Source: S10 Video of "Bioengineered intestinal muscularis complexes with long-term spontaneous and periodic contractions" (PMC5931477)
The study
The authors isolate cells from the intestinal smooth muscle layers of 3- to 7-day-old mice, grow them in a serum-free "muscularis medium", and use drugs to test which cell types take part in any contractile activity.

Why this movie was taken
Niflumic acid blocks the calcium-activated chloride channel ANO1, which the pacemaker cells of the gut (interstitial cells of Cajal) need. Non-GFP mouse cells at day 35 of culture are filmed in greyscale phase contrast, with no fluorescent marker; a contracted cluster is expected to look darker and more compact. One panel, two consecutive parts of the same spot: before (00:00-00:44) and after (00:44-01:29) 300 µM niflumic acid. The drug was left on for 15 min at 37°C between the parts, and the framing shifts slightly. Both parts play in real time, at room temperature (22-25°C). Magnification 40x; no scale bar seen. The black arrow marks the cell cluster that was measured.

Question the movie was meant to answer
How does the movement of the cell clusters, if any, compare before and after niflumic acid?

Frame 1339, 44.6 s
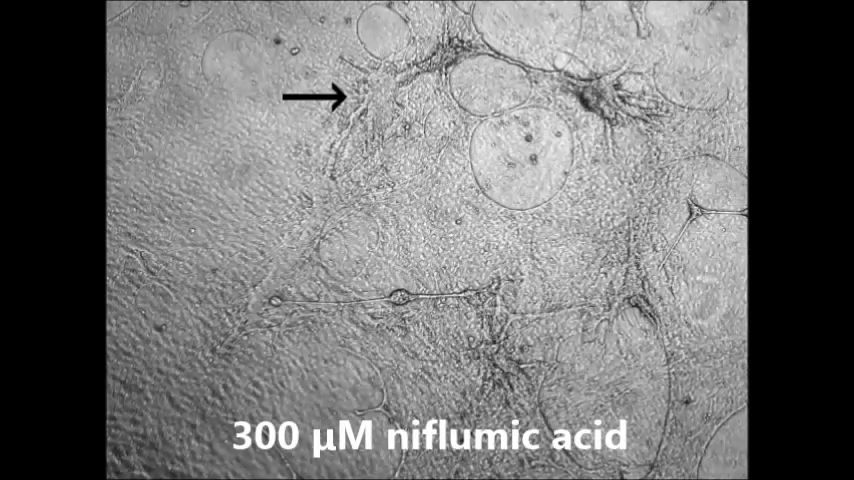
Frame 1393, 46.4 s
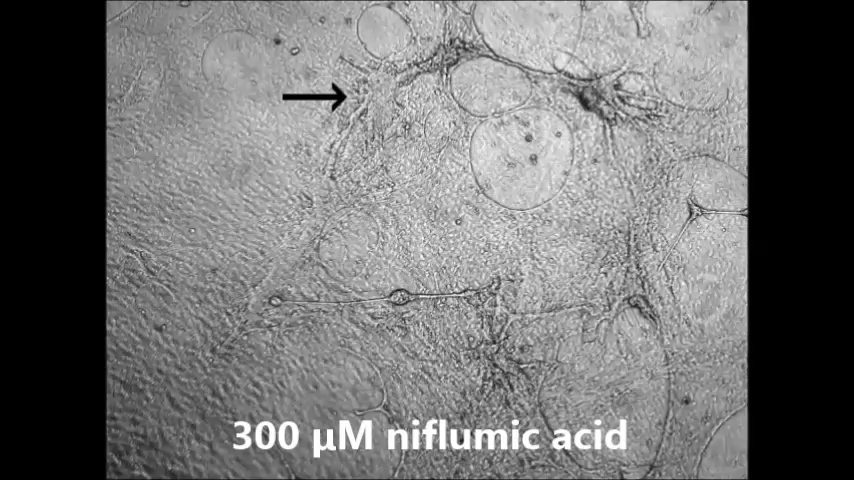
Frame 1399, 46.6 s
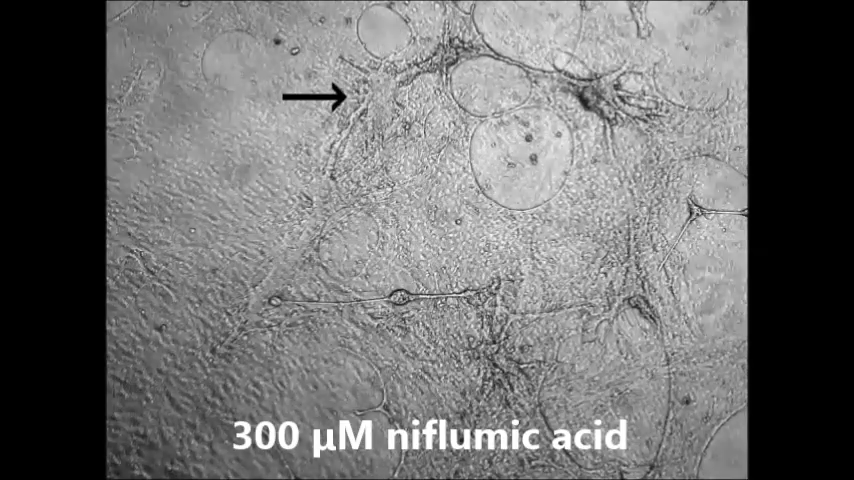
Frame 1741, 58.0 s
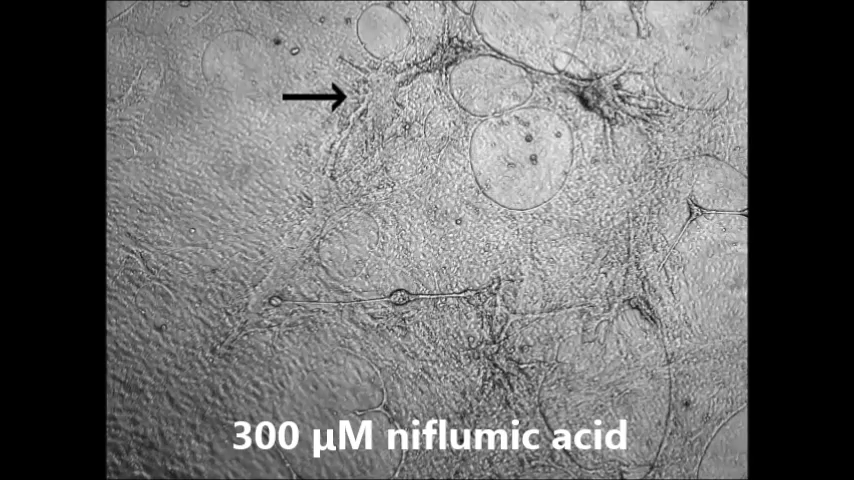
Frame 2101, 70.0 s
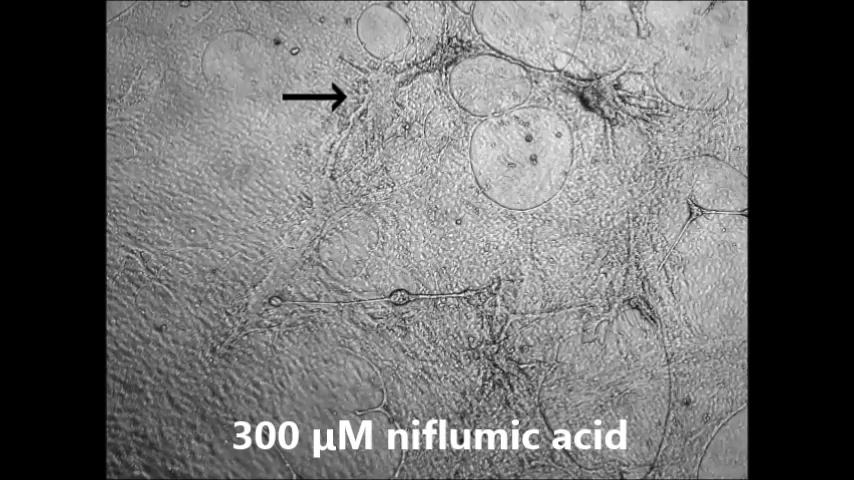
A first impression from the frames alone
Contraction survives niflumic acid in a region that did not lead the untreated beat, while the former leading site is silent. Seen: before the drug the marked cluster and its neighbouring node shortened first in each beat. In the drug they are still for 44 s, but the band shortens clearly near 45, 61, 72 and 81 s, and its rim moves more than half as far as before. Known: niflumic acid blocks ANO1 but also other channels. Inference: drug sensitivity differs by region. ANO1-dependent pacing may have dominated near the cluster, while a slower pacemaker in the band, ANO1-independent or incompletely blocked, is unmasked when the faster one fails. A measurement confined to the arrowed cluster would miss this.

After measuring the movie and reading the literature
Some gut-muscle patches still contract after niflumic acid
In one filmed field of cultured mouse gut muscle, the drug silenced the one measured cell cluster, yet two other patches kept contracting, far less often but with about half to all of their earlier movement, and out of time with each other.

What cannot be settled comes first: there is one niflumic acid culture movie, with no calcium signal, selective blocker, dose series or washout, so the cause of what follows is untested.

Niflumic acid is used in this study to ask whether pacemaker cells drive the beating of cultured gut muscle. The paper says contraction was abolished and plots a flat trace. That trace matches the marked cluster but not the whole field.

Before the drug 90% of the field moved; in the drug 12% did, so the drug's effect is large. The marked cluster shows only slow drift, below 0.4 px. The band on the right shortens four times, near 45, 61, 72 and 81 s. It draws tissue in from both ends, loses area and darkens, and moves about one sample before the rim. The rim travels about 4 px, close to its untreated median of 4.3 px but only half of the last untreated beats. The first reader's observation holds, and the shortening is active.

A second survivor was missed. A patch at the left edge moves at about 58 and 66 s with its full untreated amplitude. In both events it loses about 6% area and darkens; it does neither when the band contracts, and the band does neither when it contracts. So two patches, six events in all, survive out of time with each other.

This weakens the leader-and-follower reading. The cluster did precede the rim in 17 of 17 untreated beats, which favours it. But the left patch preceded the cluster in 12 of 17 beats, and it survives. The rim's lag was drifting before any drug, and the left patch dropped beats. Loosely coupled patches, as modelled for mouse intestine, whose firing the drug lowers unequally, is my preferred inference. Uneven or incomplete block is enough to explain it; a separate ANO1-independent pacemaker is possible but nothing singles it out. A silent patch may also just have an interval longer than 44 s.

Several results count against a neat story. Intervals shorten within the drug part, so recovery after handling is possible, although the plotted DMSO control keeps its rhythm. The treated strip contracts once and is then still. Another TMEM16A inhibitor changes ileum frequency little. Sparse events also remain in 400 uM TTX, where the paper plots a flat line, so leftovers are not specific to this drug.

Uneven activity under ANO1 block is known in anal sphincter. What is left here is a modest correction: in this field, contraction was reduced and broken up, not abolished. Whole-field calcium imaging and a selective blocker would test why.

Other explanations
1. First reader: an ANO1-dependent leader near the cluster fails and unmasks a slower ANO1-independent pacemaker in the band. For: the cluster preceded the rim in 17 of 17 beats and is silent; the band now moves first among the regions near it. Against: 1 of the 2 survivors (left patch) preceded the cluster in 12 of 17 beats, so survival does not sort by who followed; the lag was already drifting. Likelihood about 0.15.
2. Handling, DMSO or temperature after 37 C incubation. For: intervals shorten from 15.6 to 9.5 s during the drug part, as in a recovery; TTX after incubation also slows patches. Against: the DMSO trace keeps its rhythm after 15 min at 37 C (S2 Fig), but that is one plotted cluster and no movie is supplied. About 0.12 as sole cause.
3. Non-ANO1 actions of niflumic acid (established knowledge that it is not selective). Not separable here. About 0.2 as main cause.
4. Passive pull. Against: area loss and darkening local to each patch at its own events only, inflow from both ends, band first. About 0.05; an electrical start outside the view stays open.
5. Compression, focus or stage artefact: under 0.02.

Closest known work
Nearest opened: PMC7316801 (passages), mouse internal anal sphincter. An ANO1 blocker turns rhythmic global calcium events of one ICC type into asynchronous ones and spares another; it cites an 83% cut in contractions. Same: uneven sensitivity and residual, less coordinated activity under ANO1 block. Differs: tissue, drug, cell-level calcium. What is left as new: only that such leftovers occur in this cultured intestinal sheet and are missed by the plotted cluster.
PMC4740389 (opened, passages): weakly coupled oscillator model of mouse intestine with phase slips and dropped waves. Same: drifting phase between regions. Differs: no ANO1 block.
PMC9614935 (opened, one passage): discussion says niflumic acid reduced event frequency in guinea pig proximal renal pelvis. Same: rate falls. Differs: organ.
PMC3364195 (opened, passages): eugenol, a TMEM16A inhibitor, lowers mouse ileum tone with small effect on frequency; this speaks against rate lowering being a general result of TMEM16A block.
PMC12373395 (opened): chick gut organoids; no niflumic acid or ANO1 passage found.
PMC10844222 (abstract opening only): multiple pacemakers and TMEM16A in the internal anal sphincter.
Hwang 2009 and Singh 2014 on ANO1 in gut were not returned by search, so not checked; the prior literature is incompletely covered.

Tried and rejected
Codec refresh as the source of events: rejected. Passive pull: rejected by local area loss and darkening and inflow from both ends. The cluster as leader of every beat: not upheld. Independent beat frequency of the band: strain minima gave a shorter mean interval (2.35 s, against 2.42 s at the upper-left node) and a few beats where the band could lead, but half-rise times gave 17 of 17 beats with the rim behind; the two measures disagree, so only a drifting phase is claimed. Optical flow failed on S11 before the drug; kymographs used instead. The 45 s movement of the upper-left node has no area loss in its box and was not counted as contraction. Border flow in S9 ignored.

